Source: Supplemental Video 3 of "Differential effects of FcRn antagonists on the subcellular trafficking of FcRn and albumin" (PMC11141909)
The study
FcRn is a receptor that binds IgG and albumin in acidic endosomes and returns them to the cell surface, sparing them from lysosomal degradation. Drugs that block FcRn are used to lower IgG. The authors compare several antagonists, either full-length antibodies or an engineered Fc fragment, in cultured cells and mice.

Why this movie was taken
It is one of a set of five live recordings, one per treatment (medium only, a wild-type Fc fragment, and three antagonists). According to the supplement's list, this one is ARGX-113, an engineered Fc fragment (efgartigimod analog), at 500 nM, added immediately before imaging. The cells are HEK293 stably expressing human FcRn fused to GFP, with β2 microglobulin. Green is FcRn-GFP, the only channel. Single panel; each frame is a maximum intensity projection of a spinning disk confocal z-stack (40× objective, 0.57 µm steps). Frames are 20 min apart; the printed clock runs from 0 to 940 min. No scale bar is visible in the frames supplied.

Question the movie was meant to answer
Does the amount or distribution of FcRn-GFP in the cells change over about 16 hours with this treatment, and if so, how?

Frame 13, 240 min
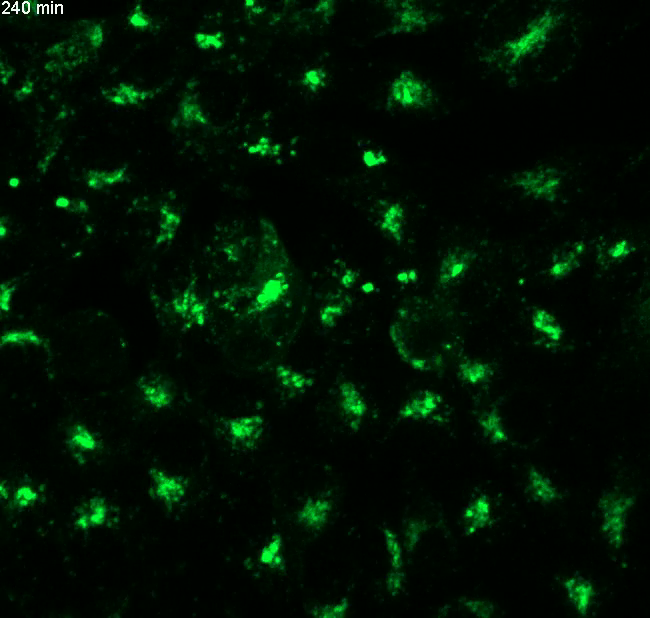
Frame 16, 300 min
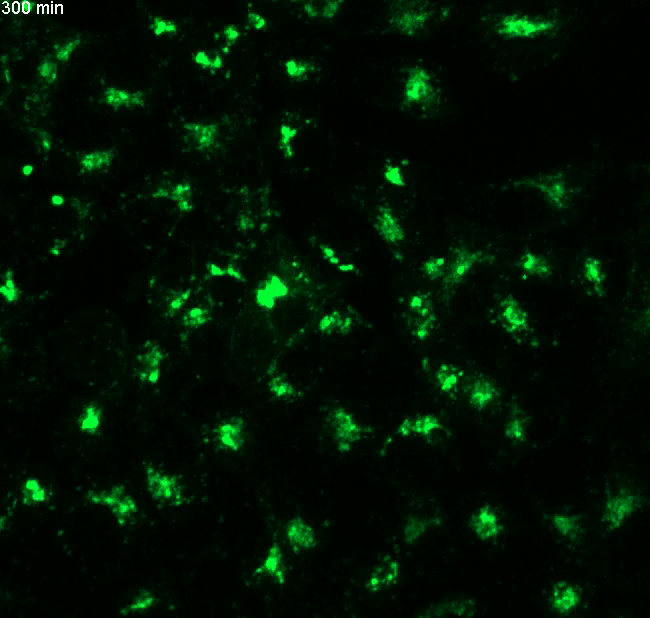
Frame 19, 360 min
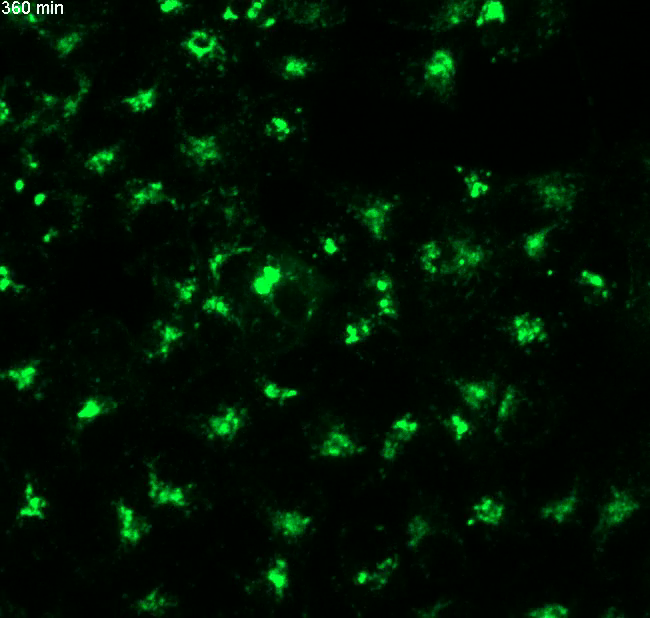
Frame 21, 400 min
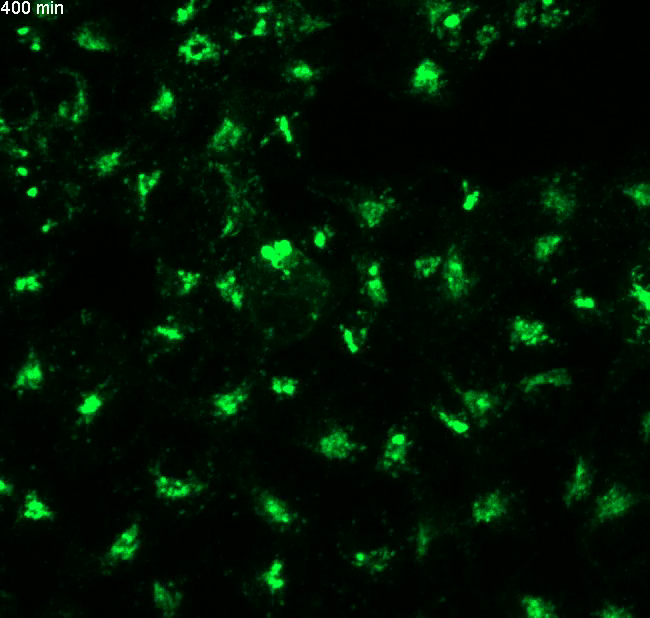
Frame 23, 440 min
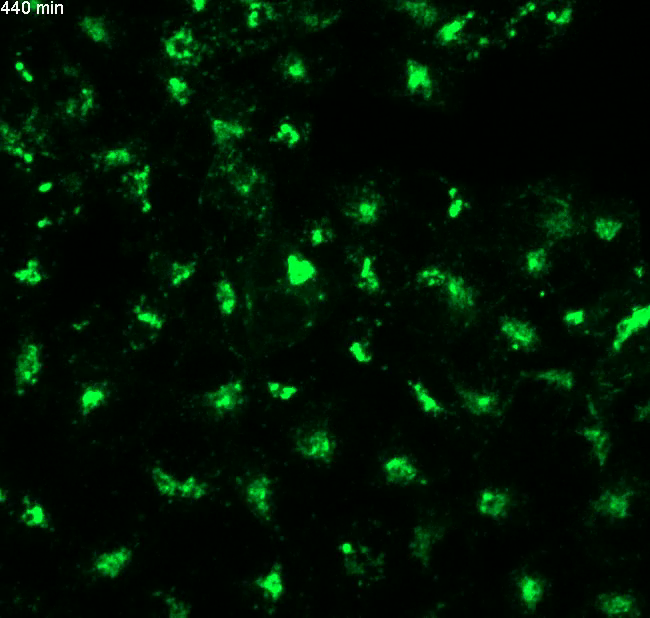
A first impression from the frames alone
One cell keeps its receptor dispersed for nearly twelve hours while neighbours compact theirs. After respreading at about 240 min, the cell appears continuous to 940 min as a broad haze with fine puncta on one side of a large dark oval, never forming a compact compartment. Since drug is in the shared medium, failure to coarsen must come from the cell. Loss of a focused centrosome or Golgi after abnormal mitotic exit, ER retention of receptor, little β2 microglobulin, or poor drug uptake could all explain it. If the cause is the centrosome, the drug effect needs microtubule gathering as well as receptor binding.

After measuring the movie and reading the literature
One drug-treated cell keeps its receptor spread out
In one movie of drug-treated cells that gather their FcRn receptor into tight bright clumps, a single large cell kept a normal amount of receptor spread over a wide patch beside its nucleus for about nine hours, but a long-lasting broad patch also occurs in a large cell that received no blocking drug.

What cannot be claimed comes first. The cell's history before 380 min is unresolved, its cause is untested, and a long-lived broad receptor pool also occurs in a movie without antagonist.

Most cells under ARGX-113 gather FcRn-GFP into tighter, brighter compartments: the median area holding half the signal falls from about 390 to about 264 pixels, with no such fall in medium. One cell is an exception. From 380 to 940 min it carries fine puncta and haze over a broad patch on one side of dark ovals. Its area stays above 550 pixels in 29 of 29 frames, and in the last 12 of 12 frames no other pool exceeds it. It holds an ordinary amount of receptor, so arrangement differs, not quantity. This is one cell among roughly 45-65 pools per frame, in one movie.

The first reader's version is narrowed in several ways. Nearly twelve hours becomes about nine: between 260 and 360 min there are two pools, the lower one a tight arc, and the upper one reads as ordinary at 320-340 min. They join at 380-420 min, with a total larger than the round cell had. The cell may therefore be the former round cell after a failed division, or another cell. In f20-36 up to three other windows per frame are more dispersed, mostly dim ones around the bright neighbour. Bright granules reappear late.

The strongest counter-evidence comes from the wild-type Fc movie. There a large cell with several dark ovals keeps a broad pool above the same threshold for 32 frames, though it looks more focused. Medium has runs of up to 17 frames, N027 only 3. Large cells with naturally broad pools therefore exist without antagonist, and a specific failure of the drug effect is not needed. Multinucleation alone is not sufficient, because the bright neighbour makes one compact compartment. Mitosis alone is not either: daughters of another division are compact within one to two hours.

The conclusion that the drug effect needs microtubule gathering as well as binding is not tested: no DNA, centrosome, Golgi or drug label is present.

The paper plots mean GFP volume and I found no such cell described. FcRn is normally scattered in puncta, and endosome position depends on motors and the cell cycle. What remains new is an n = 1 exception. A useful test would induce cytokinesis failure and count broad pools with and without labelled ARGX-113.

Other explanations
1. Loss of a focused microtubule centre after failed mitosis, so retained receptor cannot be gathered (about 10%). For: prolonged rounding, extreme late spread. Against: pool is still one-sided, lower pool was a tight arc at f14-19, identity across f12-20 unresolved; the needed markers are absent.
2. The late cell is not the round cell: a neighbour or migrant exposed or merged at f20-22 (about 20%). For: totals do not match (73-81k versus 105-120k). Against: upper pool keeps its place through f13-21.
3. Poor drug uptake or binding (about 5%). For: resembles undrugged cells. Against: nothing direct; drug is unlabelled.
4. ER retention or lack of beta-2 microglobulin (about 5%). For: haze. Against: a focused pool at f1 if this is the same cell (A50 476), and late granules.
5. Overlapping cells or projection/saturation artefact (about 5%). For: maximum projection, crowding, saturated neighbours. Against: no repeated frames, neighbours sharp, persists 29 frames.

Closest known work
PMC11141909 (opened, passages): same movie, population volume only; no distribution per cell. PMC5560688 (opened, part of Results): endogenous FcRn in fixed HepG2 is punctate throughout the cell, denser near the nucleus; so a scattered pattern is normal without antagonist; no time course. PMC6163544 (opened, passages): RAB5 endosomes move by Kinesin-2, cluster at spindle poles at mitotic onset and then disperse; no FcRn, no antagonist, no persistence after exit. PMC11853475 (opened, passages): the recycling compartment normally gathers around the centrosome. PMC10941482 and PMC6369537: search abstracts only, not opened. Left as new: only a single-cell exception to ARGX-113 compaction, n = 1.

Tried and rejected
Dimness (window GFP ordinary). Window and background choice. Repeated frames. Multinucleation alone (bright neighbour compacts). Mitosis alone: one other division has both daughters compact within about 1-2 h (A50 312-384 and 150-223); a second has compact pools afterwards in its region (141-249 for the clean windows, 301-479 where bright neighbours intrude), with daughters identified only by eye. Dispersal from 240 min (dips at f17-18). My earlier statement that no sampled pool exceeded it throughout f33-48: wrong at f36. My earlier statement that no other movie has an equivalent: withdrawn after checks.

